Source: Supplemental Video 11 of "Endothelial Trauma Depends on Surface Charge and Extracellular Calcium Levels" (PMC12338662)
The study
The authors expose endothelial cells to histones, positively charged proteins released into blood after trauma and in sepsis, and test how calcium entry, extracellular calcium and membrane surface charge bear on the response. Ionomycin, a calcium ionophore, is the comparison stimulus.

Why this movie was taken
It is an additional example of live membrane imaging under histones. Cultured human endothelial cells (EA.hy926 line according to the methods) are labelled with FM1-43, a dye that fluoresces when inserted in lipid bilayers; it does not normally cross the membrane of intact cells, but can enter damaged or permeabilised cells and stain internal membranes. Single panel, apparently one field drawn as a tilted plane in perspective; blue to yellow-white probably means low to high dye signal (no key given). Methods give 50 µg/mL histones and 1 frame per second; the caption gives a 30 min recording at 96x speed. No clock or scale bar; the moment of histone addition and the calcium level are not stated for this movie. The number rests on file order.

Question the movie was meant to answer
What, if anything, happens to the shape, movement and dye labelling of endothelial cell membranes during histone exposure, and is it the same in all cells?

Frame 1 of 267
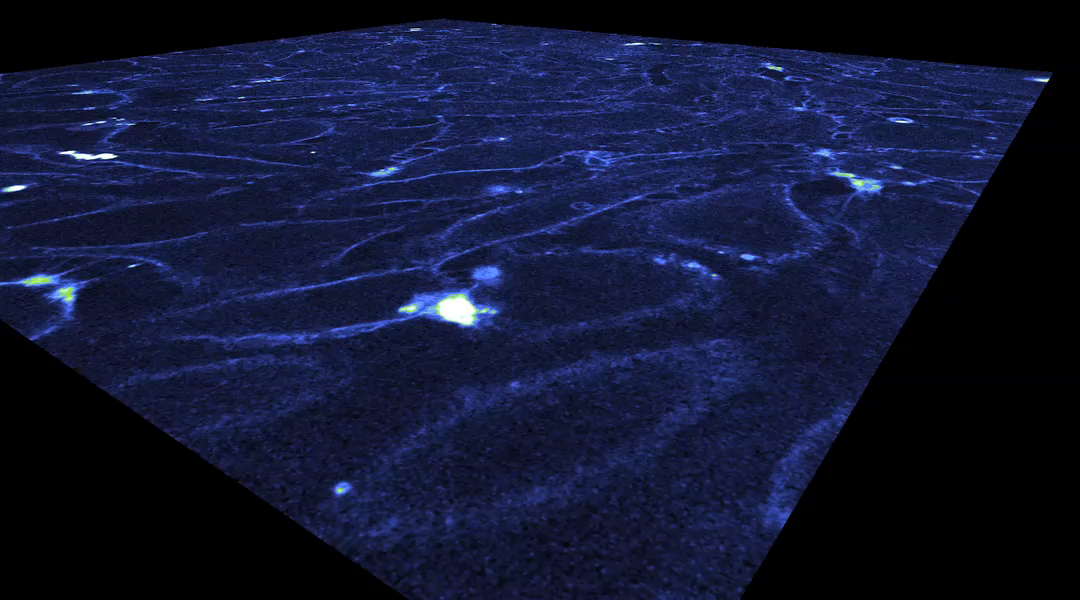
These endothelial cells form a nearly continuous sheet and, in most of the field, still keep FM1-43 out. The dye marks thin, elongated borders where the membranes of neighbouring cells meet or overlap, while the cell interiors stay dark, with no stained nuclear envelopes or internal membranes. In vessels, such a sheet separates blood from tissue, and each plasma membrane holds cytosolic calcium thousands of times below the level outside. Its outer face is negatively charged, largely from glycocalyx sugars, with anionic lipids such as phosphatidylserine kept mostly on the inner leaflet.

Histones, being strongly cationic, can bind this surface, and in other work they permeabilise membranes and let calcium in. The experiment asks whether the membranes then bleb, move, take up more dye or admit it, and whether all cells respond alike.

The sheet is not uniform at the start. A few compact, very bright clusters sit at cell borders, one with a dimmer rounded body beside it; these are probably dying cells, membrane fragments or dye aggregates, and small rings elsewhere may be vesicles or blebs. Because the time of histone addition is unknown, this is a low-labelling starting state, not a proven untreated baseline, and these structures cannot yet be attributed to histones.

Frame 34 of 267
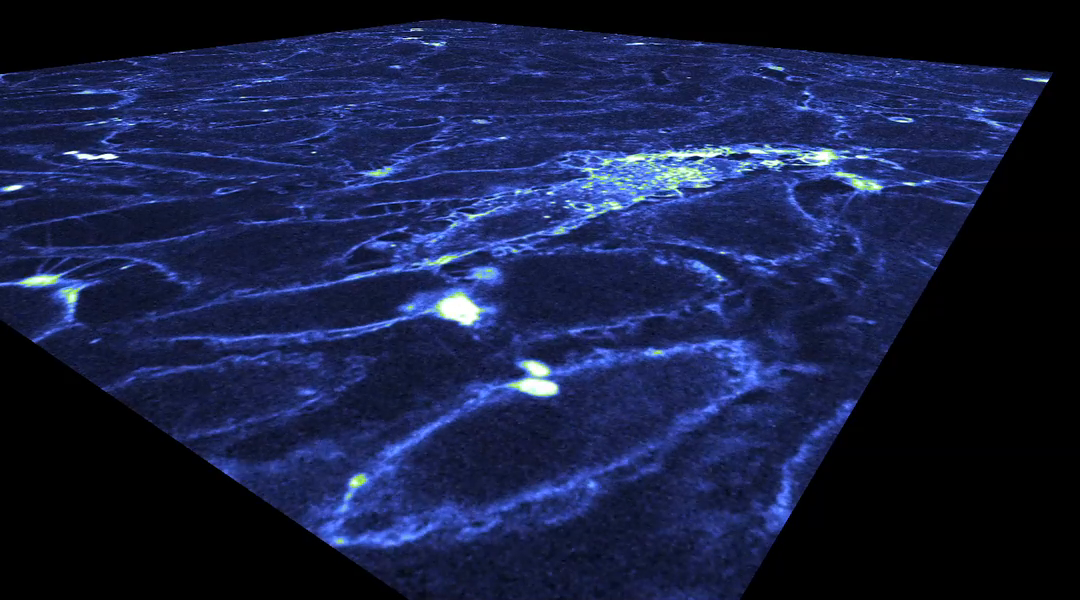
One endothelial cell has probably lost its membrane barrier while most of its neighbours still hold theirs. FM1-43 first brightens along one edge of this elongated cell, with scattered puncta inside. Labelling then spreads inward and along the cell, until a dense mesh of strands and small rings fills much of it. A local breach would explain this order: dye enters near that edge and stains internal membranes such as ER and vesicles as it spreads. Endocytosis or folding of the surface could add to the mesh. If playback is even, this takes roughly 3 to 4 minutes.

Most adjacent cells keep dark interiors, so the response is clearly unequal. Their borders do brighten and look rougher, which may reflect dye loading, ruffling or a focus change, and does not show permeability.

At one such border, a faint body brightens in place over about a minute and is joined by a second. These are probably dye-filled blebs, though settled fragments are possible. The cell they border stays dark for most of the interval, but in the last half minute or so a slight haze starts at one end of its interior, so its barrier may be starting to fail too. Calcium entry is a plausible driver, but it is not measured here.

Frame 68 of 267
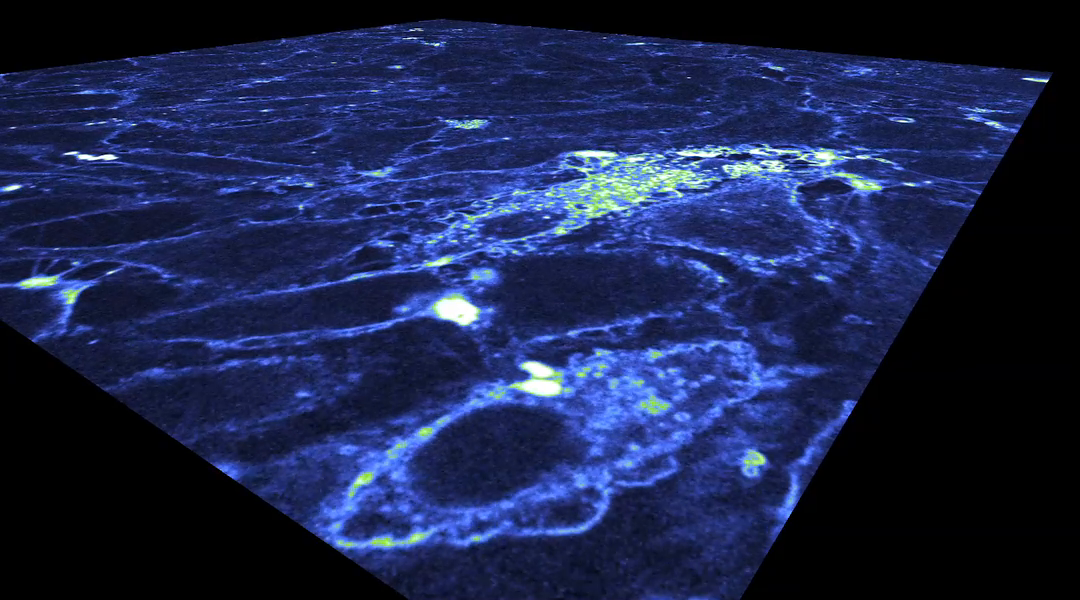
A second endothelial cell, the one bordered by the paired bright bodies, now probably admits FM1-43, so the response is staggered between neighbours. A faint haze rises on one side of its interior, becomes a fine mesh, then resolves over about 2 minutes into rings and puncta. The oval it leaves dark is probably the nucleus, which has little internal membrane for the dye to stain. Haze before rings suggests dye reaching ER and other organelles, whose membranes may then swell or vesiculate; endocytosis could supply some rings.

This cell's surface also remodels: thin-walled lobes push out along one side over the adjacent cell and persist, consistent with blebs or lifted membrane. A small folded ring also appears over a neighbouring cell, either a new bleb or settled debris.

The first cell's mesh grows brighter and coarser, with no sign of recovery. The cell between the two stays dark inside, so neither proximity nor shared exposure alone sets the timing.

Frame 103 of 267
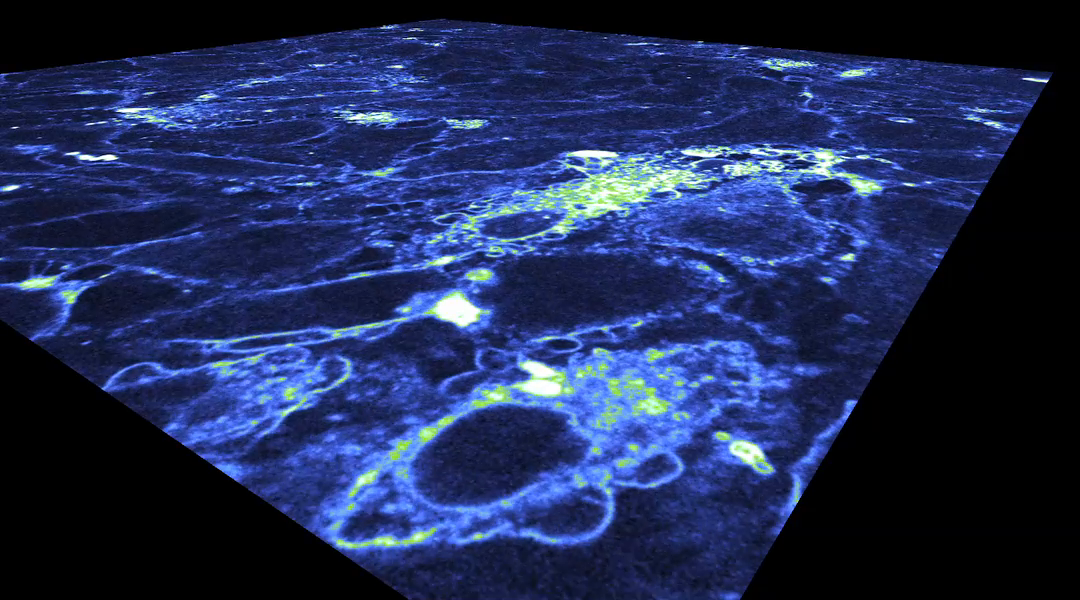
A third endothelial cell, beside the second, switches abruptly from quiet to injured. It stays almost unlabelled for about 2 minutes; then, within some 40 to 80 seconds, its borders brighten, a mesh spreads inside and thin-walled loops swell at its edges. This delay and sudden change suggest a threshold, perhaps when damage or calcium entry outpaces membrane repair. Brighter borders could also reflect lipid scrambling, since FM1-43 binds exposed anionic lipid in other cells. More distant cells develop similar patches, so the response is spreading in number, not in an obvious wave.

The second cell's lobes round up into smooth blebs with dark interiors, which favours pressure pushing out membrane detached from the actin cortex over simple folding. Its nuclear rim sharpens, and one also emerges in the first cell, supporting dye access to the nuclear envelope and ER. New thin loops form near the paired bright bodies, yet the cell between the first two remains dark inside.

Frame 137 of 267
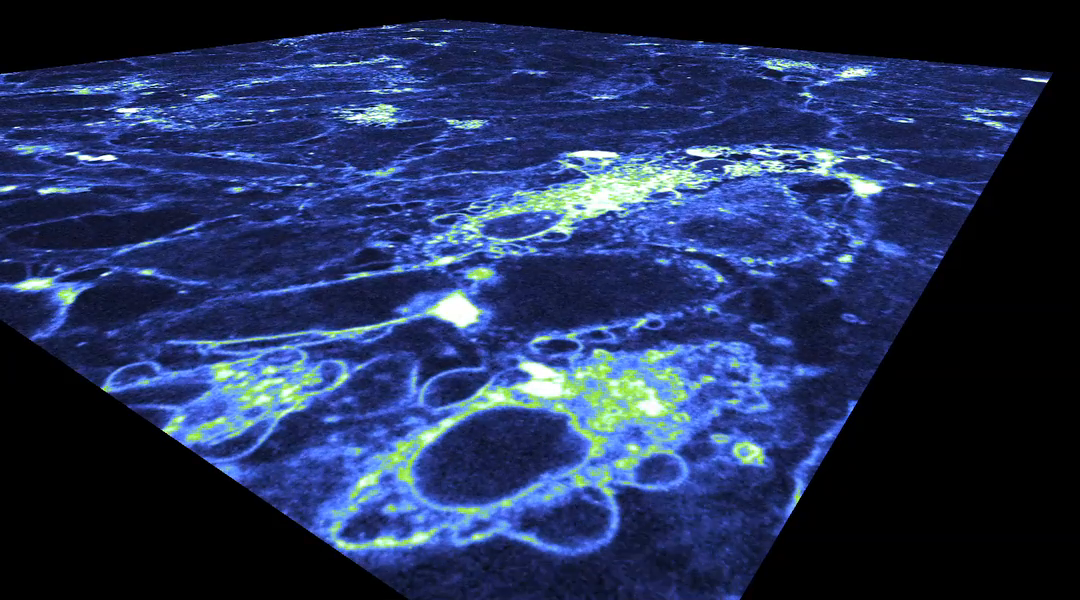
The injury now deepens within cells already affected more than it recruits new ones nearby. In the third cell, the faint mesh fills in steadily over almost 4 minutes and condenses into bright patches, as expected if FM1-43 keeps entering and loading ER and vesicles. A thin-walled bleb also pushes out from its lower flank early in the interval, then enlarges and stays.

In the second cell, the nuclear rim becomes brighter and more continuous, and the cluster of rings beside it brightens, again without sign of resealing. Blebbing continues alongside this loading. The second cell's largest bleb advances by about a quarter, and beside the paired bright bodies small loops inflate and become one smooth bleb. Facing it, on the third cell's side, a hazy patch sharpens into a thin wall, and the two fronts close on each other. None of the large blebs retracts. In healthy cells, blebs usually retract within a minute or two as actin contracts beneath them (PMC4632591), so that recovery has probably failed here. Their dark interiors suggest few organelles inside, not an intact barrier, because the dye fluoresces only in membrane.

The cell between the first two still excludes dye, so its resistance has lasted through several minutes of injury next door.

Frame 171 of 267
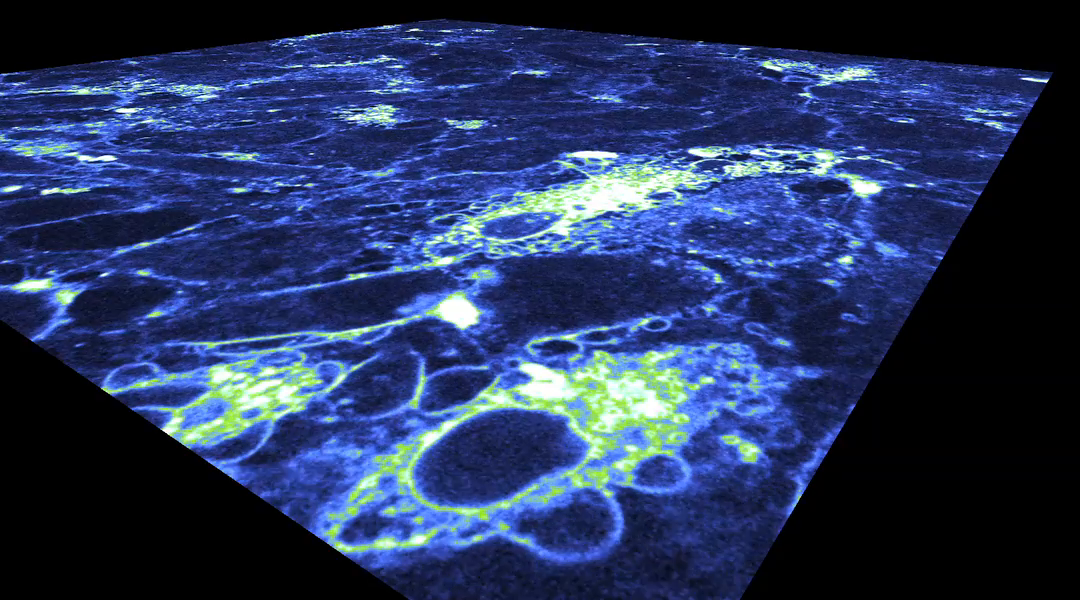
Two neighbouring blebs expand until they press together, while the injured cells keep loading dye. The wall on the third cell's side and the smooth bleb beside the paired bright bodies meet early in the interval. Their contact flattens into one bright shared wall, as two soft, pressurised sacs would do, and this wall then moves slightly toward the second cell's bleb. The sac on the third cell's side may hold the higher pressure, though its size or stiffness could also decide the shape.

Other movement is slowing. The second cell's largest bleb creeps outward by only about a tenth, less than half its previous advance, and its nucleus barely changes size. Such slowing fits pressure that is running down through a leaky membrane, with no actin-driven retraction. Labelling does not slow in the same way: the ring cluster beside that nucleus brightens steadily over nearly 4 minutes until many rings merge into saturated patches. Continued FM1-43 entry into crowded ER and vesicles would explain this, although vesicle swelling or fusion could contribute.

The third cell also fills in, and a dim oval, possibly its nucleus, becomes clearer among the stained membranes. The small folded ring over the neighbouring cell collapses into an irregular patch, fitting a fragile vesicle or detached bleb.

Several distant cells gain brighter patches, so recruitment continues there. The cell between the first two still keeps a dark interior.

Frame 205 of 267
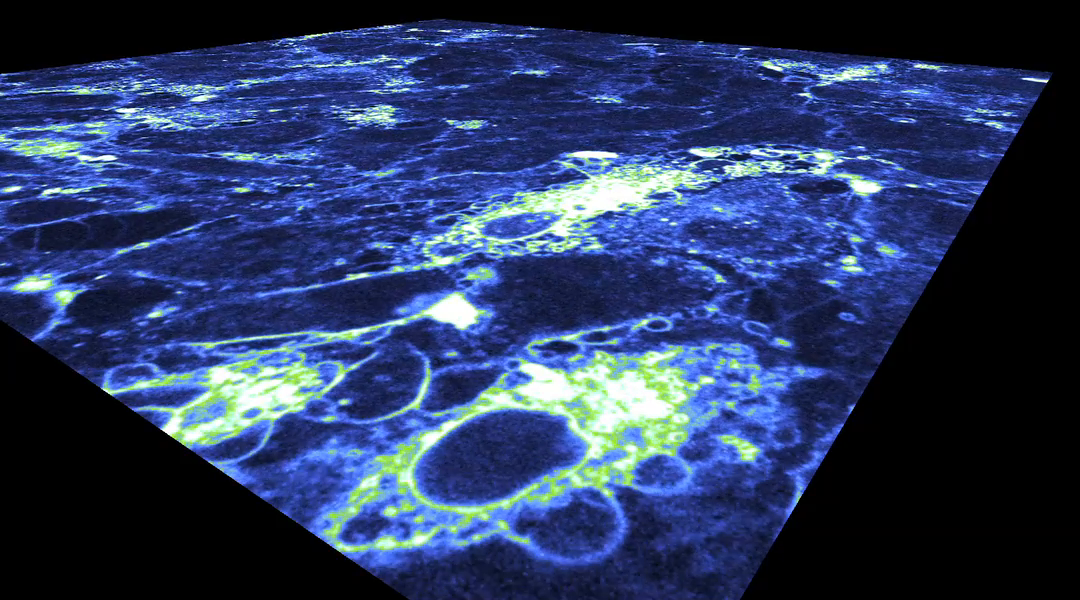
Bleb expansion is now running down toward a resting shape. Between the third and second cells, the sac on the third cell's side completes a broad, rounded loop with a dark interior. Its wall shifts only slightly over nearly 4 minutes, but it brightens and curves into the second cell's bleb, whose own wall grows thin and uneven. The second cell's largest bleb still edges outward, more slowly than before, and its nucleus hardly changes size. A progressive slowing, with no retraction, is expected if pressure across leaky membranes is equalising.

The second cell continues to load FM1-43. Its saturated core beside the nucleus widens, and rings and puncta sharpen in the fainter mesh around it. Dye reaching more of the ER and vesicles fits this, with membrane vesiculation a possible contributor; resealing is not evident.

Farther away, thin strands stand out more clearly across a long dark oval. One of them has been faintly there since the first minutes, so they are probably existing tethers or folds taking up dye, although the curved ones could be bleb walls. The cytoplasm beside the oval still lacks an obvious mesh. Other distant cells gain bright patches, and the cell between the first two keeps a dark interior, so the sheet's response remains uneven.

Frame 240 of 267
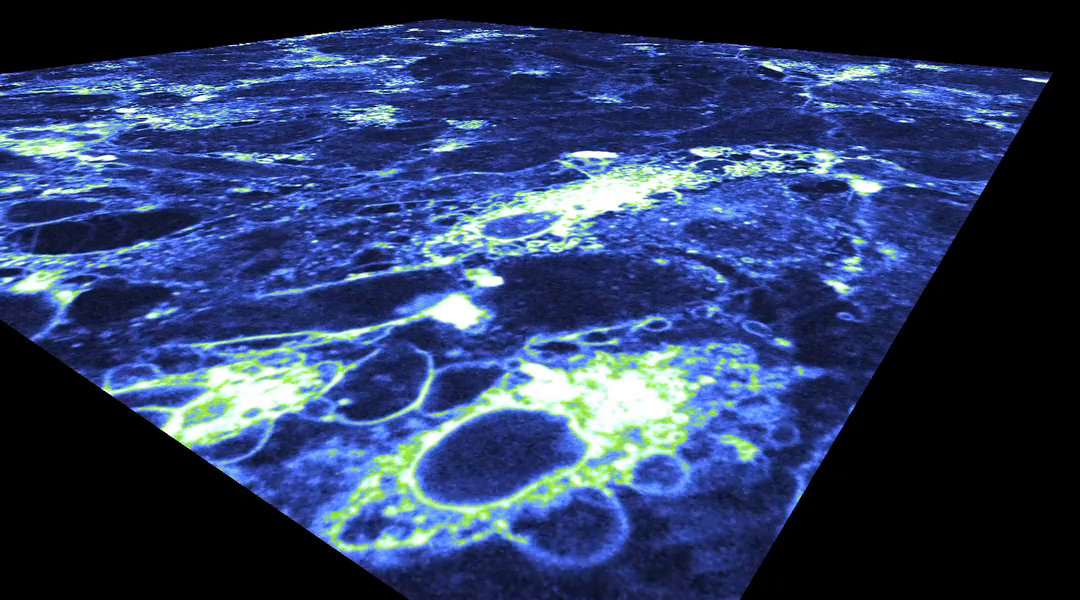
Another endothelial cell is probably becoming permeable, more than 20 minutes into the recording, so some cells hold their barrier far longer than others. Beside the large dark ovals crossed by thin strands, fine puncta appear about a minute into this interval, then thicken into a mesh that spreads through the adjoining cytoplasm over the next few minutes. FM1-43 reaching ER and vesicles through a leak would explain this, although endocytosis or a ruffled surface could contribute. The ovals were dark before this staining and become better outlined as signal rises around them, so they contain little membrane in this plane. They may be nuclei, lifted membrane or gaps in the sheet, and strands bridging one of them favour a gap or lifted membrane there.

The third cell's core saturates further, while the loop between it and the second cell holds its size, so that bleb's expansion has largely stopped. At the edge of the resistant cell, next to the large bright cluster present from the start, a small body flares to saturation within about half a minute beside the dimmer rounded one. It resembles the paired bodies that appeared earlier and may be a bleb filling with dye or a settled fragment. The second cell's nucleus and large blebs stay much the same size, and the cell between the first two still lacks an obvious internal mesh, so its resistance persists.

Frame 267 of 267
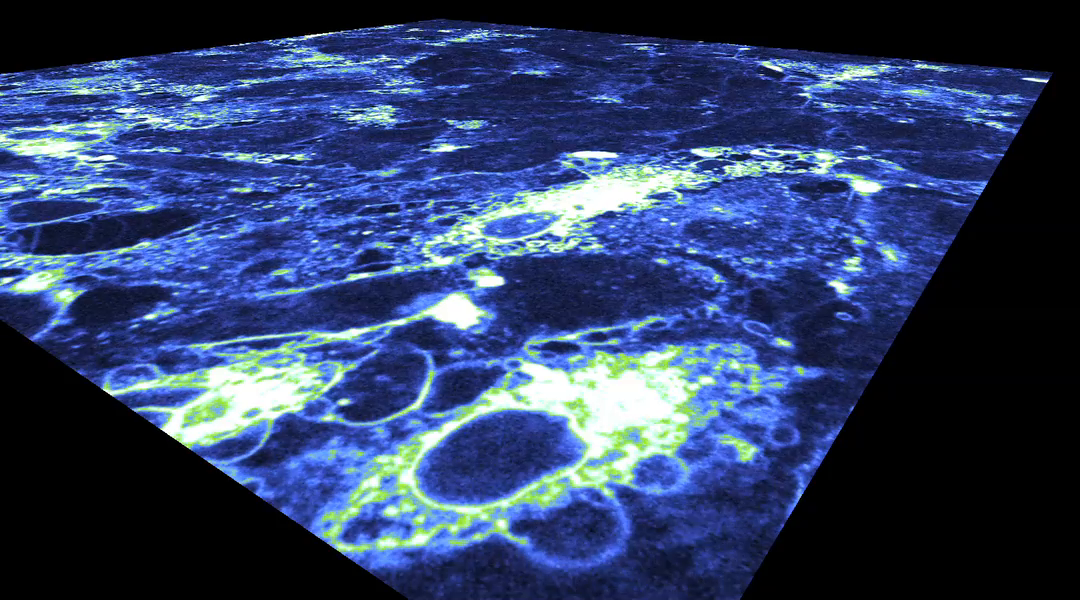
The newly permeable endothelial cell keeps loading FM1-43, so recruitment is still under way when the recording ends. Over about 3 minutes, the puncta and mesh beside the large dark ovals become denser and spread along its cytoplasm, probably as dye reaches more ER and vesicles. A smaller dark oval stands out as staining rises around it, possibly the nucleus. A thin-walled loop also forms at the edge of the lower large oval, consistent with a new bleb. The large ovals barely change, and thin strands still span one. Membrane tethers across a gap in the sheet could explain this, but overlapping blebs remain possible.

The third cell's core fills further, while the second cell's nucleus and large blebs hold their size. None of the clearly injured cells visibly clears dye or retracts its large blebs. The cell between the first two still has a mostly dark interior, so injury remains staggered, with no uniform collapse. Without a control or calcium signal here, the movie cannot assign the cause.

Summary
Endothelial cells form a sheet whose plasma membranes normally exclude FM1-43. Histones can bind membrane phospholipids and, in other work, alter permeability and admit calcium (PMC5520745). Times assume even playback of the stated 30 min, about 6.7 s per frame.

At the start, dye marks mainly cell borders. By about 4 min, one cell has filled with a mesh of labelled strands and rings, probably ER and vesicles reached through a leak, and a haze is starting in a neighbour. That second cell fills with rings by 7.6 min and extends broad lobes that round into blebs. A third switches abruptly at about 10 min; distant cells are not simply later, since one patch brightens by about 7 min and others at 9 to 10 min. From about 12 min, a bleb on the third cell's side and one on the second cell's side grow toward each other, meet at about 16 min and share a wall that settles by about 23 min. The second cell's largest bleb keeps creeping outward ever more slowly while dye loading continues. Another cell develops an internal mesh from about 24 min. At 30 min, no clearly injured cell has visibly recovered, yet the cell between the first two remains mostly dark.

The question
The movie answers the descriptive question clearly for the nearer cells, but leaves the cause open. Endothelial membranes gain dye, form persistent blebs and label internally, while most cells show little displacement. The response is not the same in all cells: frame 68 shows two strongly labelled cells beside a dark one, frame 137 adds the third cell and rounded blebs, and frame 267 shows further recruitment with the dark cell still resistant. Internal labelling probably reflects permeability, but endocytosis and lipid scrambling could contribute. It is also not specific to histones, because an ionomycin recording from the same study shows internal membranes and nuclear rims gaining dye over 30 min. Histone timing, calcium level and a control are absent here, so the movie cannot test histones, calcium or surface charge as the driver.

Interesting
1. One cell keeps a dark interior between two injured neighbours (frames 68–267). It may bind less histone, have a thicker glycocalyx or repair faster. Resistance to dye is fairly certain; its mechanism is a guess. Image labelled histone, glycocalyx and calcium together, then inhibit repair.

2. The second cell's largest bleb advances by about a quarter in frames 103–137, a tenth in the next interval and only about 3% in each of the last two, yet internal labelling keeps rising. Pressure may be equalising while actin recoil has failed. The slowing is clear, the explanation moderately likely; another histone recording from this study also pairs internal loading with a lasting bleb. Image actin and myosin, add an impermeant cytosolic tracer, and vary osmolarity.

3. The cell below the first gains a faint granular haze by frame 68, which strengthens by frame 137 but never reaches its neighbours' intensity. It may be partly leaky, repairing, or only endocytosing dye. Confidence is low, because focus or overlapping membrane could contribute. Compare propidium iodide entry with FM1-43, block endocytosis, and use z-stacks.

